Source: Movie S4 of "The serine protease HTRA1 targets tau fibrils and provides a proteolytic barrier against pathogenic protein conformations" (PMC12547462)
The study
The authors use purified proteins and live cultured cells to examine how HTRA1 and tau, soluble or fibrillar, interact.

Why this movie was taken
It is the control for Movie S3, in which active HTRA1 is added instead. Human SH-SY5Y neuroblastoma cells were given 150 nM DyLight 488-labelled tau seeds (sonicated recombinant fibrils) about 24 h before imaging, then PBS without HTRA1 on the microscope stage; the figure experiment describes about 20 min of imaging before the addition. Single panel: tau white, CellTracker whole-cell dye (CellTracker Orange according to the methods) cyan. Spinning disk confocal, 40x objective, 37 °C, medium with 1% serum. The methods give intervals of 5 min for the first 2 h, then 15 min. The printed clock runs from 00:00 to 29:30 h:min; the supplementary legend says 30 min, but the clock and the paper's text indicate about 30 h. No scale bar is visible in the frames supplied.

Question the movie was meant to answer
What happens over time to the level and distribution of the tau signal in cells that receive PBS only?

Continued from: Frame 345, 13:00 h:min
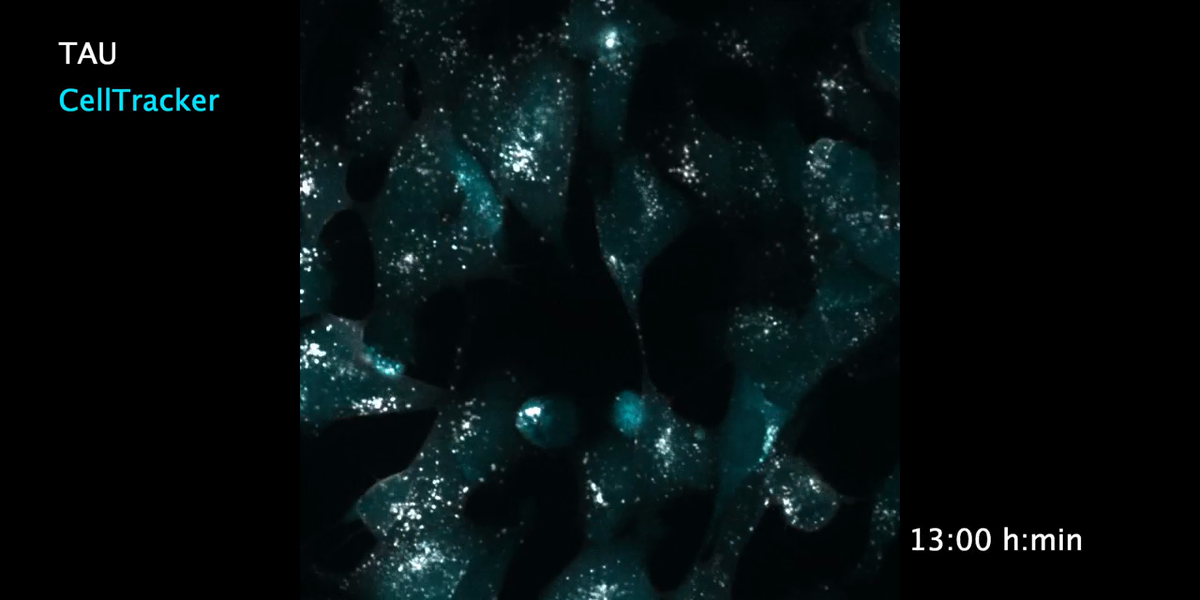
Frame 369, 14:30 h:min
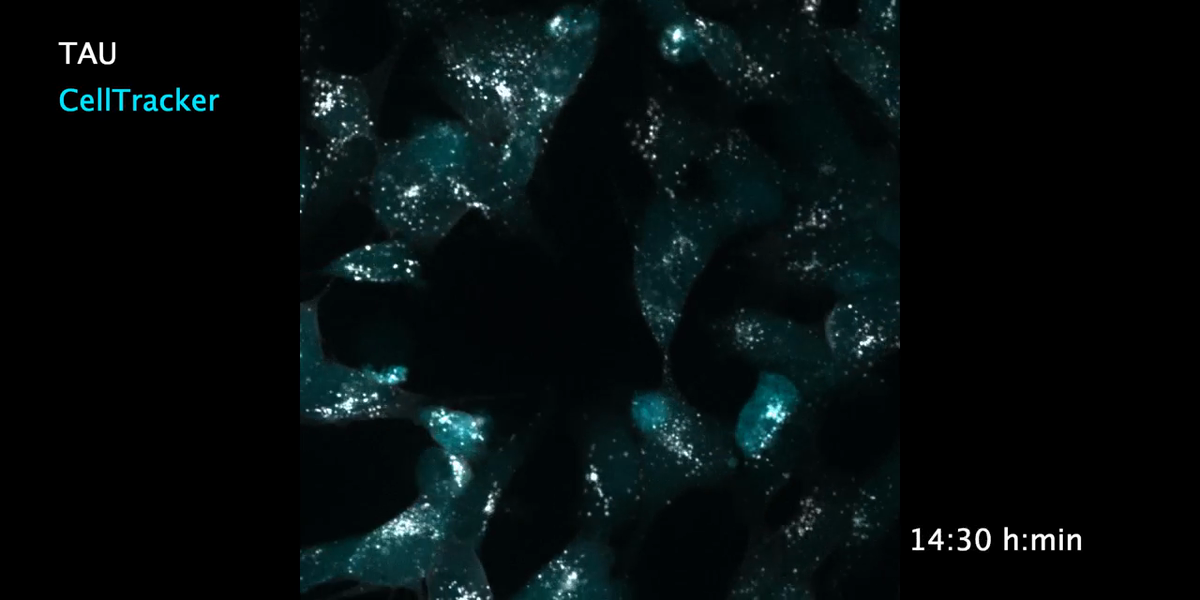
At lower right, the lobed cell probably completes division: by 13:15 two tau-bearing cells lie joined by a narrow bridge, with bright puncta on both sides of it, and by 13:45 both have flattened and their puncta spread out. Cytokinesis would again share the cargo between daughters.

Elsewhere actomyosin-driven shape change dominates, and the cells carry their tau with them. The CellTracker-rich cell on the right narrows to a spindle by 13:45, then pulls in its tail and becomes a bright oval by 14:00. Its tau patch tightens with it, so the brighter signal is probably packing; mitotic rounding, motility and early death all remain possible. A lower-left cell likewise compacts from 13:15 into a bright oval with its tau along one side. A spindle-shaped, tau-bearing cell advances into the central gap from 13:45, probably migrating along the free edge. The hourglass-shaped cell has extended back toward its lower neighbour, shortening the tether.

The central suspected dying cell loses most of its dim swelling by 13:30, consistent with collapse or leakage. By 14:30 its tau-rich remnant has met the lower-left oval; one bright body lies above a dim, rounded one, so which is which is uncertain and uptake is not shown. The other dead-cell swelling remains faintly visible beside its fragment. Labelled tau persists without clear net loss.

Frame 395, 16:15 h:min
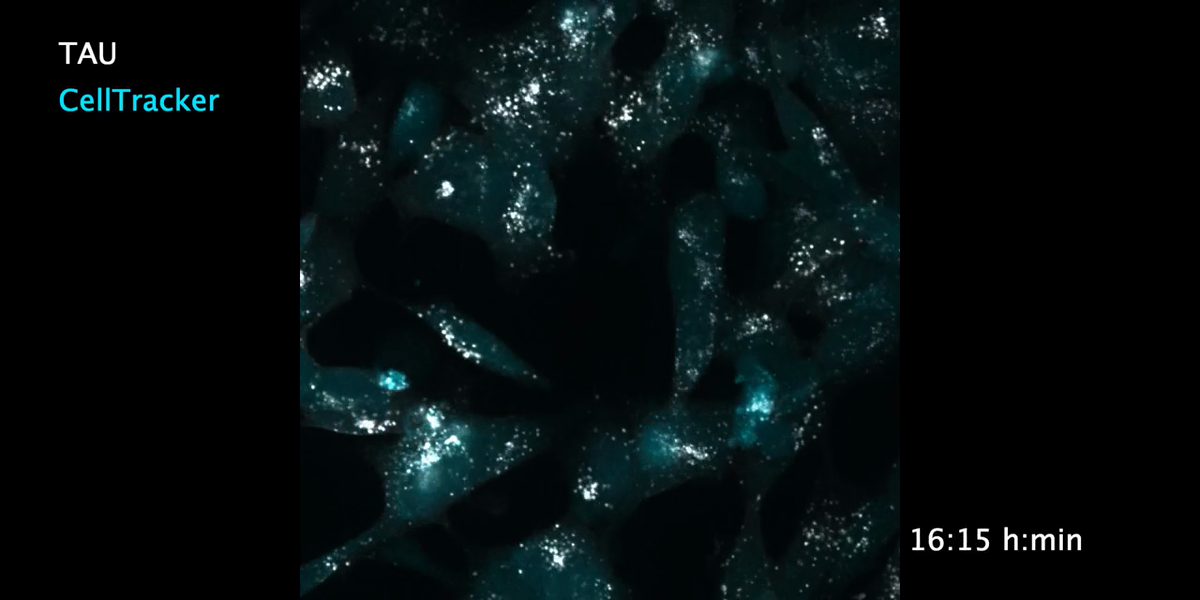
The compacted lower-left cell, rather than the dying central remnant, probably forms the smooth sphere with a tau-bright cap that stands at their meeting point from 14:45 to 15:15. The sphere holds about as much CellTracker as the earlier oval and more than twice as much as the remnant, which probably survives as a small, hazy, tau-bearing piece at its side. By 15:45 the sphere is gone as a separate body, and a spread cell with large puncta and hazy CellTracker occupies the site through 16:15. Re-spreading of a living cell would explain this; overgrowth or efferocytosis, actin-driven engulfment of a dying cell, would look similar and would pass tau on rather than clear it. The other dead-cell fragment stays distinct beside its neighbour, so uptake there is not supported.

The spindle-shaped cell keeps migrating into the gap, stretching a thin, puncta-bearing process ahead by 15:45. The hourglass-shaped cell lengthens into a strap and its tether broadens. The CellTracker-rich oval turns ragged without daughters, favouring death or re-spreading over mitosis. An upper-left cell gathers tau into one compact spot by 16:00. Across the layer, tau remains punctate without clear net loss.

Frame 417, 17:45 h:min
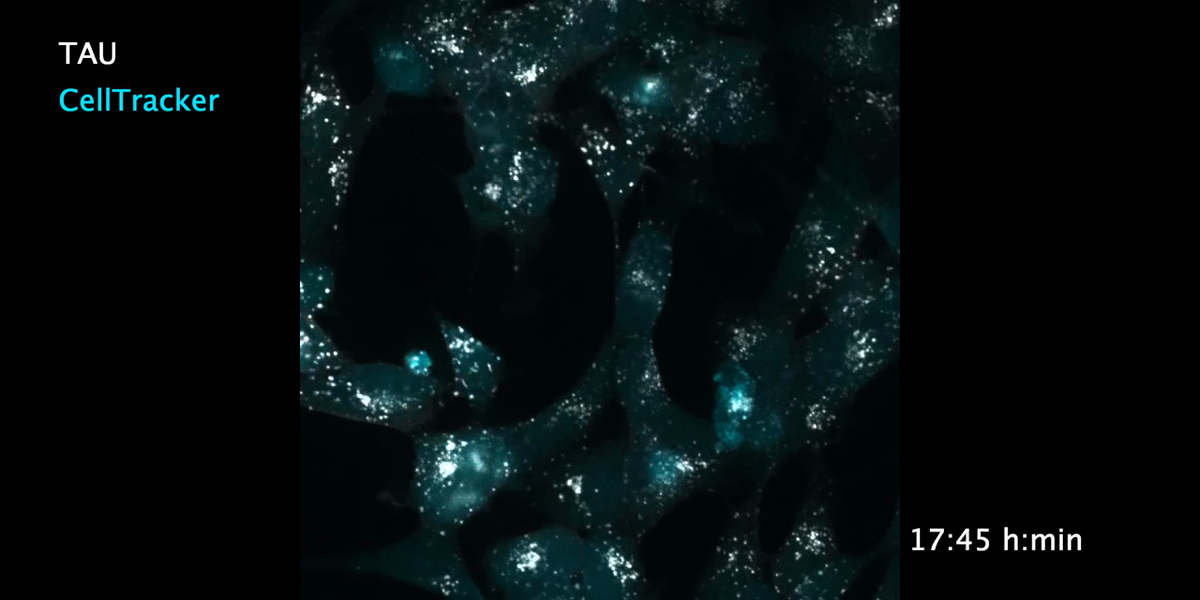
The cell with the compact tau spot probably divides. The spot loosens by 16:45, and by 17:00 the cell is a sphere with a dye-poor centre and puncta around it. At 17:15 the centre is a dark slit, as a chromosome plate would make, and at 17:30 the outline is pinched between two lobes pressed against a neighbour. By 17:45 the cell flattens again, its daughters hard to separate from that neighbour. The earlier gathering and scattering of its tau fits endolysosomes collecting at the centrosome and dispersing at mitotic entry, as in the central cell.

The spindle-shaped cell stops advancing and turns. Its thin front reaches the layer below by 16:30 to 17:00, then withdraws; the cell is a short oval by 17:30 and spreads again beside the dead-cell fragment by 17:45. Retreat after contact resembles contact inhibition of locomotion, though loss of adhesion is possible.

The strap-like cell releases its upper contact, leaving a thread, while a lower process arches along the gap. The lower-left cell compacts around hazy CellTracker-bright bodies, so overgrowth, engulfment and overlap remain possible. The other fragment rounds but stays separate. The ragged CellTracker-rich cell still does not re-spread, favouring death. Tau remains punctate without clear layer-wide loss.

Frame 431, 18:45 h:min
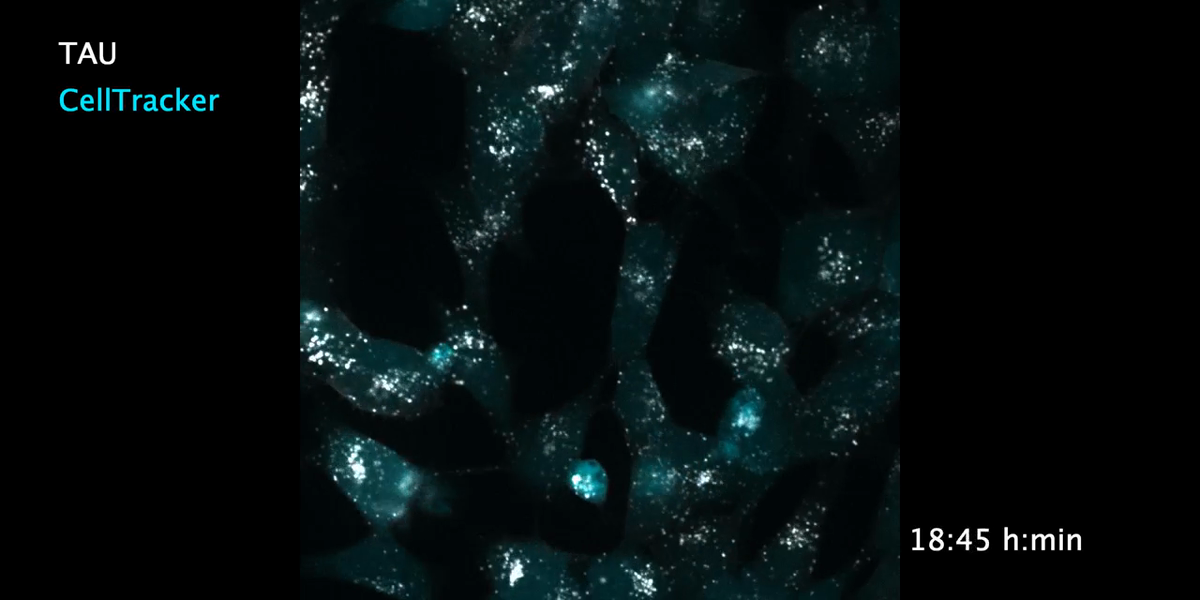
A second wave of cell contraction begins while neighbours rebuild contacts across the gaps. A flat tau-bearing cell at the lower centre collapses between 18:00 and 18:15 into a faceted, CellTracker-bright body, then becomes a small, smooth sphere by 18:45. Its tau stays packed to one side, unlike the scattered puncta of earlier mitotic spheres, so apoptotic shrinkage seems more likely, although mitotic entry remains possible.

The lower-left cell withdraws from its neighbour, leaving a thin, puncta-bearing thread. By 18:15 its bright bodies lie at its edge with haze beyond its outline, weakening the engulfment reading; dead material lying on the cell, shed debris or blebbing would fit better.

Meanwhile, the upper-middle cell extends a process, probably actin-driven, to the spindle-shaped cell by 18:45, carrying puncta into its advancing part. That cell spreads against the dead fragment, now between two neighbours without clear uptake. The short tether above the strap-like cell fills with tau-rich cell body. Tau is redistributed without clear net loss.

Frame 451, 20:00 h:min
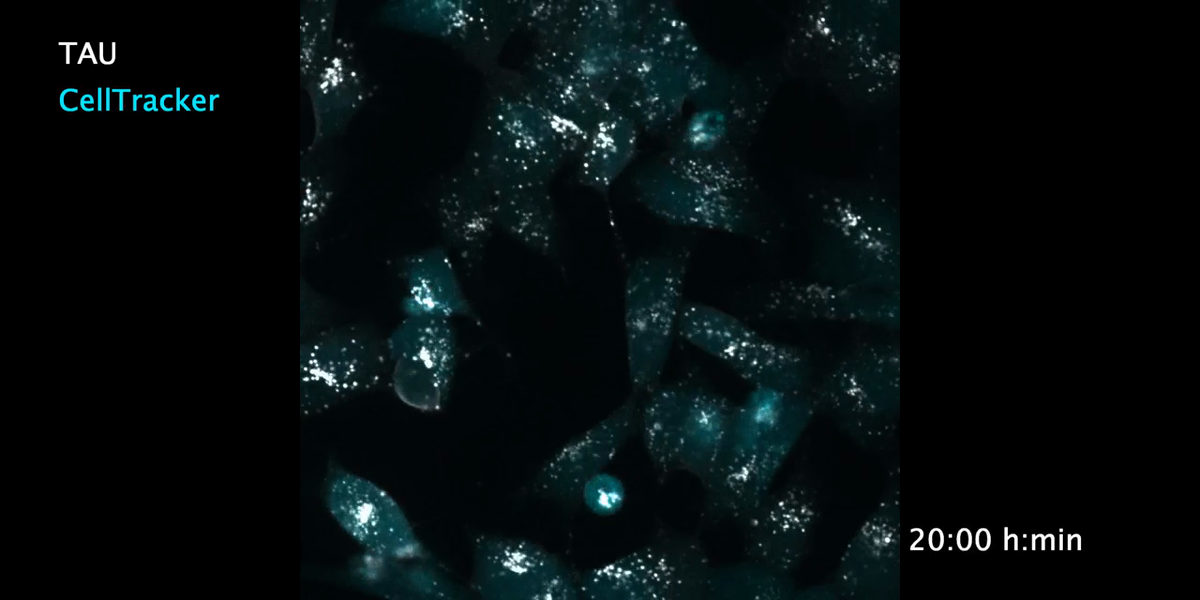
The cells lose bridges between neighbours and contract into separate islands, so cell-free gaps merge. The spindle-shaped cell detaches from the lower layer after 19:15, retracts its tail and is compact against its left neighbour by 20:00, ending the bridge with the upper-middle cell. Another cell retracts upward from the strap-like cell, leaving a puncta-bearing thread. Actomyosin contraction and adhesion loss probably drive both, concentrating tau as the bodies shrink.

The left neighbour rounds, and by 20:00 bulges with a smooth, dye-poor lobe bearing a faint tau rim: perhaps a bleb with tau at its surface, or a large vacuole. The dead fragment shifts across that neighbour and now overlaps the spindle-shaped cell, without proving engulfment.

The small sphere shows no cleavage and packs its tau into one mass, favouring death, though slow mitosis is possible. A CellTracker-bright body also separates from an upper-right cell, probably dead material or a rounded neighbour. Punctate tau persists without clear net loss.

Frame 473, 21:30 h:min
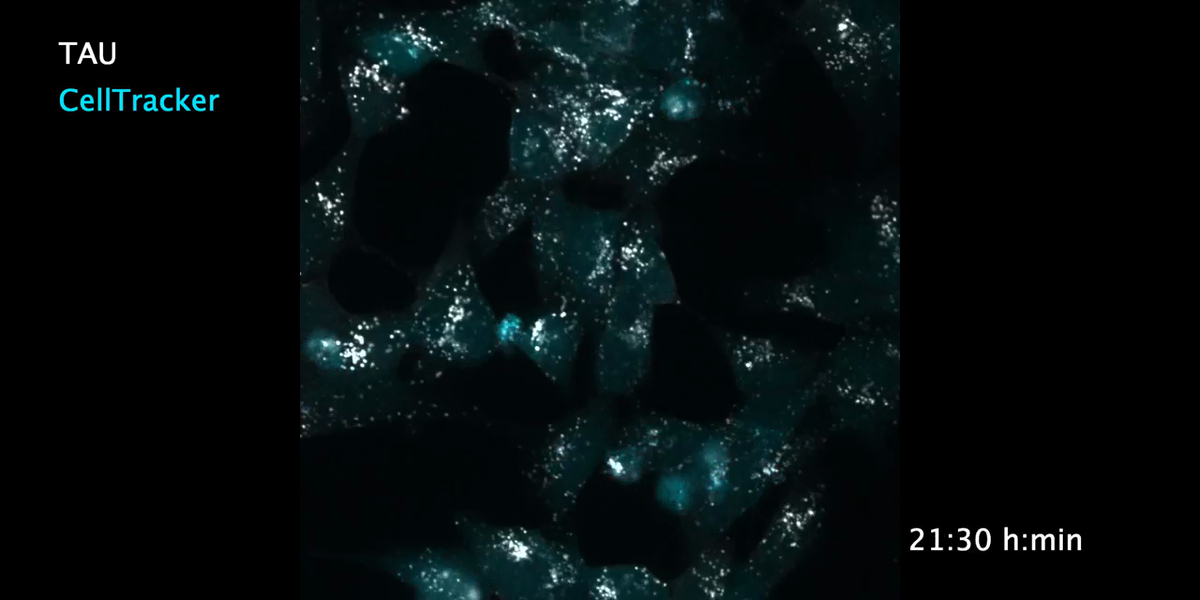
The cells reverse the previous retreat and spread back into the gaps, reconnecting the islands. The left neighbour absorbs its dye-poor lobe by 20:15 and is flat by 20:30 to 20:45, so a reversible bleb or re-spreading fits better than a lethal change. The spindle-shaped cell crosses to its other side, elongates by 21:00 and nears the strap-like cell by 21:30, its puncta travelling along. The upper-middle cells also regain broad contact with the strap-like cell, probably through actin-driven protrusion.

The tau signal disappears across the field at 21:15 and returns in full at 21:30, reflecting a focus shift, not clearance. That plane, probably above the flat cells, shows the dead fragment as a crescent and several CellTracker spheres, suggesting that these bodies stand tall or lie on the layer. Because no tau is visible anywhere in it, the plane cannot show what these bodies carry. The fragment's height gives engulfment no support. The small sphere remains round there without cleavage, still favouring death over mitosis. Punctate tau persists without clear net loss.

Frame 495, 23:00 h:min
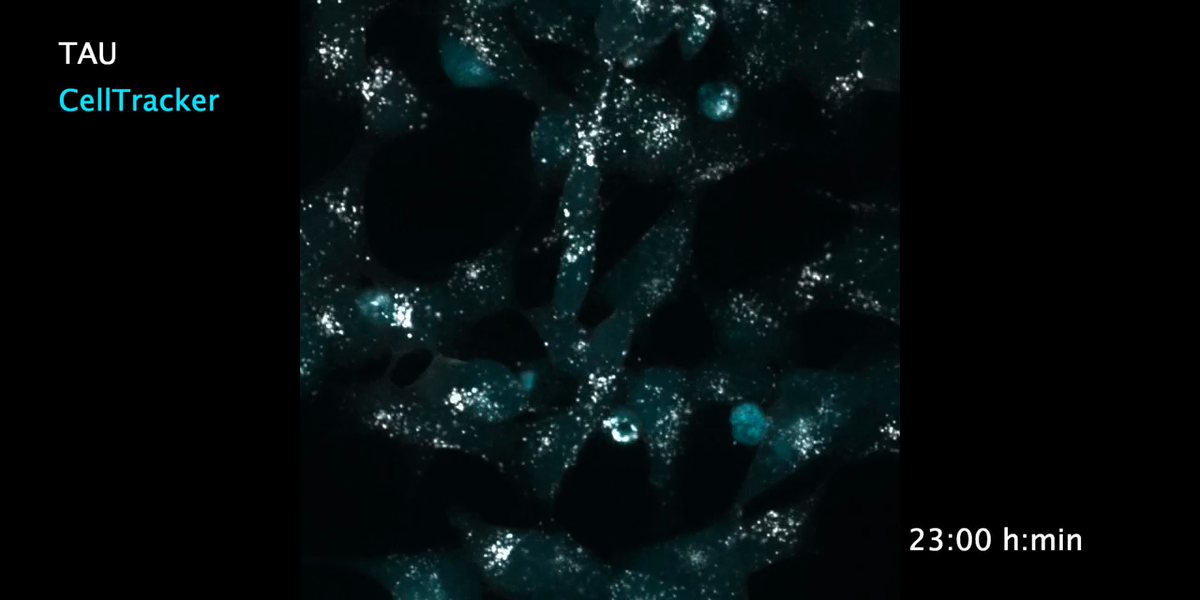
The cells keep breaking and remaking contacts across the central gap. The strap-like group withdraws from the upper-middle cells by 22:00 and crowds against the spindle-shaped cell, whose identity is then lost. By 22:30 one cell bridges upward again, and by 23:00 it is a narrow column with tau puncta strung along it. Actin-driven protrusion followed by tension between adhesions would explain the thinning; the puncta are probably endolysosomes aligned with its microtubules. A neighbouring cell stretches along the gap until 22:15, then retracts its upper end and shortens.

The left neighbour moves into the lower layer, and the dead fragment goes with its edge, shrinking and dimming by 23:00. Gradual breakdown, engulfment or a focal change could explain this; no tau release is evident.

The small sphere remains uncleaved after over four hours, its tau now arranged in a ring, further favouring death. Another tau-poor, CellTracker-bright sphere becomes sharply defined at lower right, its fate open. Elsewhere tau remains punctate without clear net loss.

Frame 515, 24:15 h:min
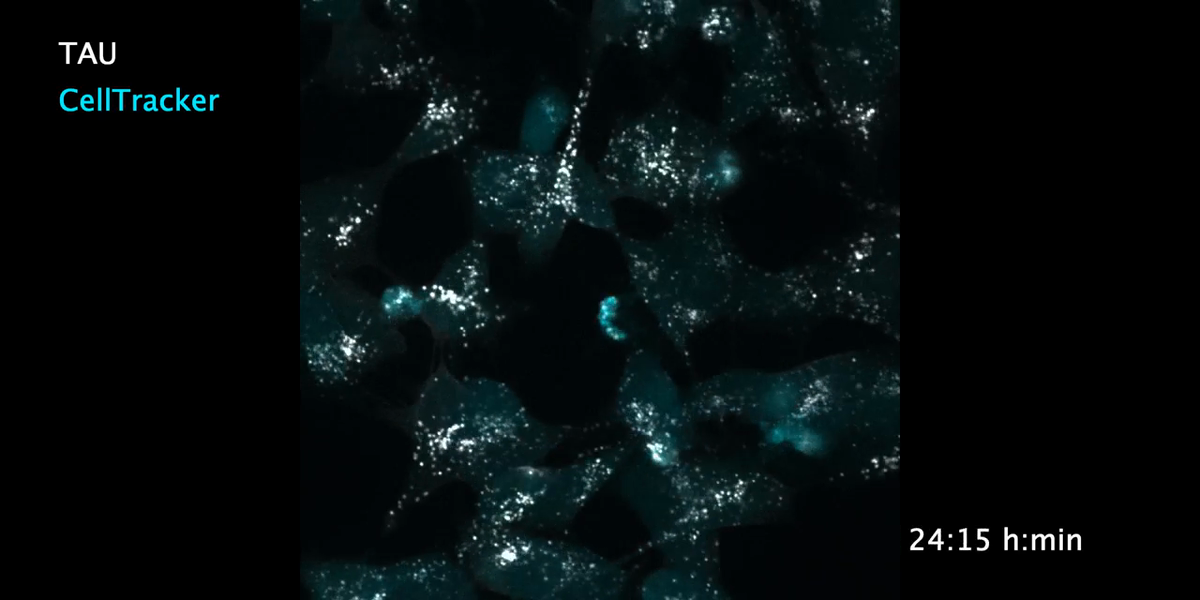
The cells break their bridge again, and the central gap becomes one wide opening. The narrow column thins to a thread against the lower layer by 23:30, then draws up into the upper group by 24:00. Actomyosin recoil after adhesion loss would explain this, and the puncta are pulled in with the cell body. Above, separating cells leave a thin process packed with a row of tau puncta, probably endolysosomes confined along its microtubules.

The dead fragment comes off the left neighbour by 23:30, drifts across the opening and, if it is the same body, turns into a crescent by 24:15. This argues against the earlier suggestions of engulfment or breakdown. The crescent holds a curved row of small tau puncta about as bright as those in the fragment hours earlier, so the dead cell's labelled tau is still with it rather than cleared or taken up.

The small sphere's tau ring collapses into a patch against a lower cell, and the lower-right sphere is replaced by irregular CellTracker signal over its neighbour. Uptake, overlap, re-spreading or focus could explain either. Punctate tau persists without clear net loss.

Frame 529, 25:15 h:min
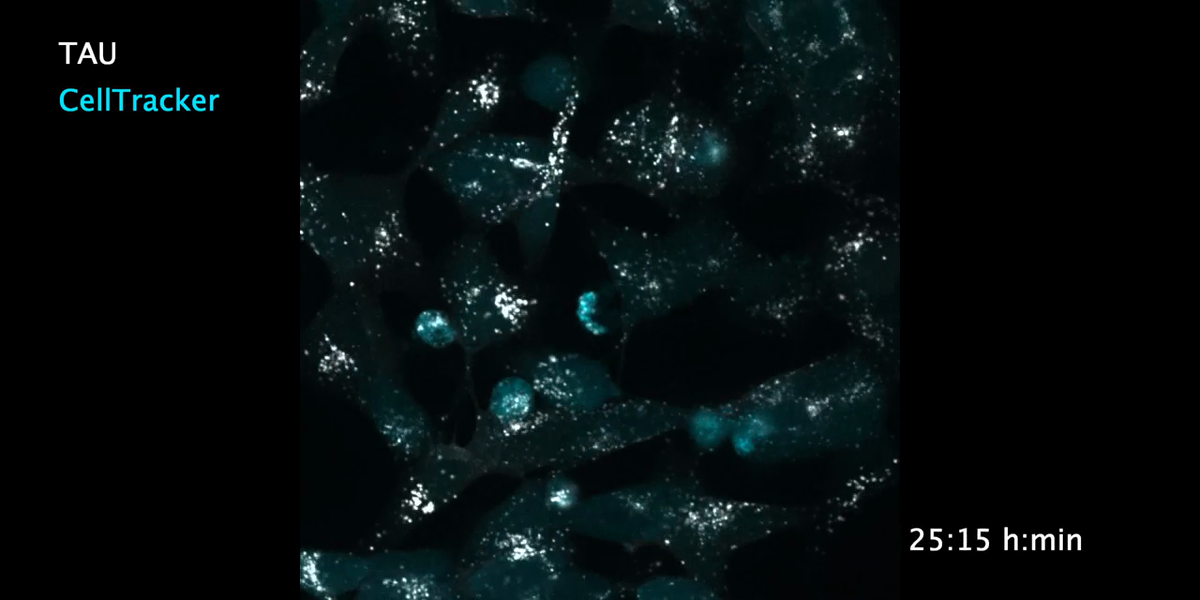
A tau-loaded cell in the lower layer rounds abruptly while its neighbours crawl into the ground it vacates. Its broad, CellTracker-rich body draws into a dome by 24:30 and is a smooth sphere by 25:15, with puncta packed mainly on its lower side. Cortical actomyosin contraction and adhesion loss probably drive this; mitotic entry and early death both remain possible, since neither chromosome plate nor cleavage is clear.

The upright lower-layer cell detaches and migrates left into the gap, becoming an oval beside that sphere with its puncta travelling inside. The crescent overlaps it at 24:30 to 24:45, then lies clear again, so contact did not lead to uptake.

The earlier small sphere persists as a compact, tau-bright body, disfavouring re-spreading. The irregular lower-right signal resolves into two round, tau-poor bodies, perhaps apoptotic fragments or refocused cells. In the upper group, endolysosomes form a second short row by 25:00, probably along microtubules or a cell border. Tau remains punctate without clear net loss.

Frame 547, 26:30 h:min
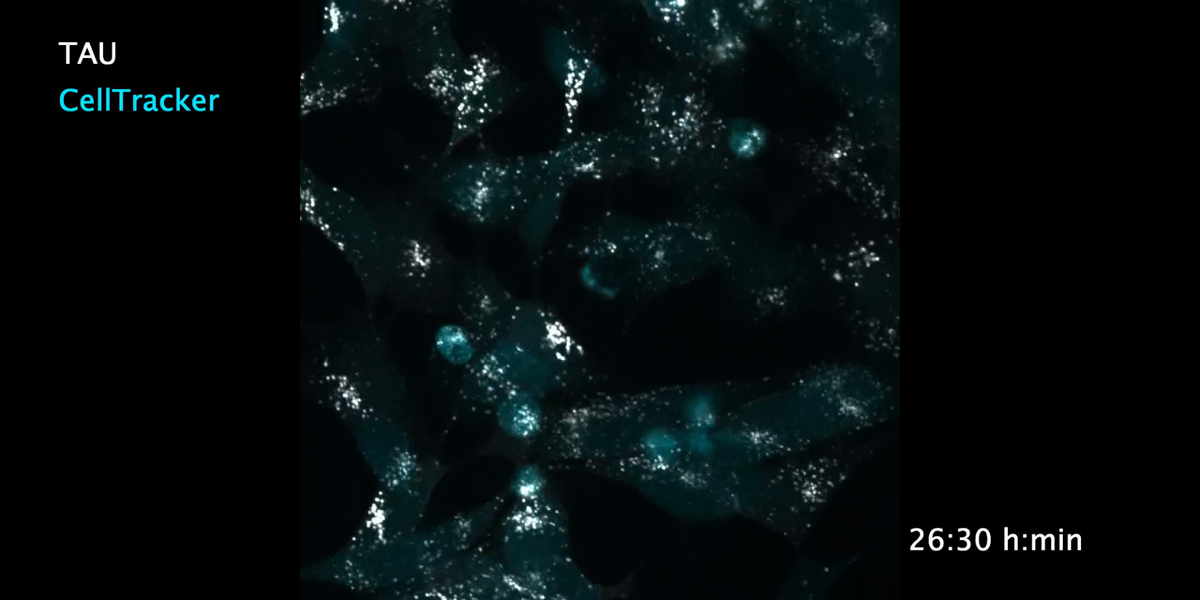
The cells regroup around the central gap, and the oval migrating cell leaves the lower layer for the upper side. It swings up past the rounded cell by 25:30 and joins the heavily loaded cell by 25:45 to 26:00, its puncta moving with it. Below, a tau-rich cell pulls away from its right-hand neighbour, which shifts against the lower layer, so a new gap opens. Actomyosin contraction and changing adhesions probably drive both.

The rounded cell stays spherical for at least 75 minutes without cleavage; slow mitosis and death both remain possible. The earlier small tau-bright body stays with the contracting lower cell, without clear uptake.

The crescent lodges beside an upper cell and dims by 26:30, perhaps from dye loss or a focal change. A CellTracker-bright sphere separates from its upper-right host, favouring a body lying on that cell.

In the upper group, the second tau row disperses by 25:45 and a compact cluster loosens, probably through vesicle transport and spreading. The longer row persists, as does punctate tau overall.

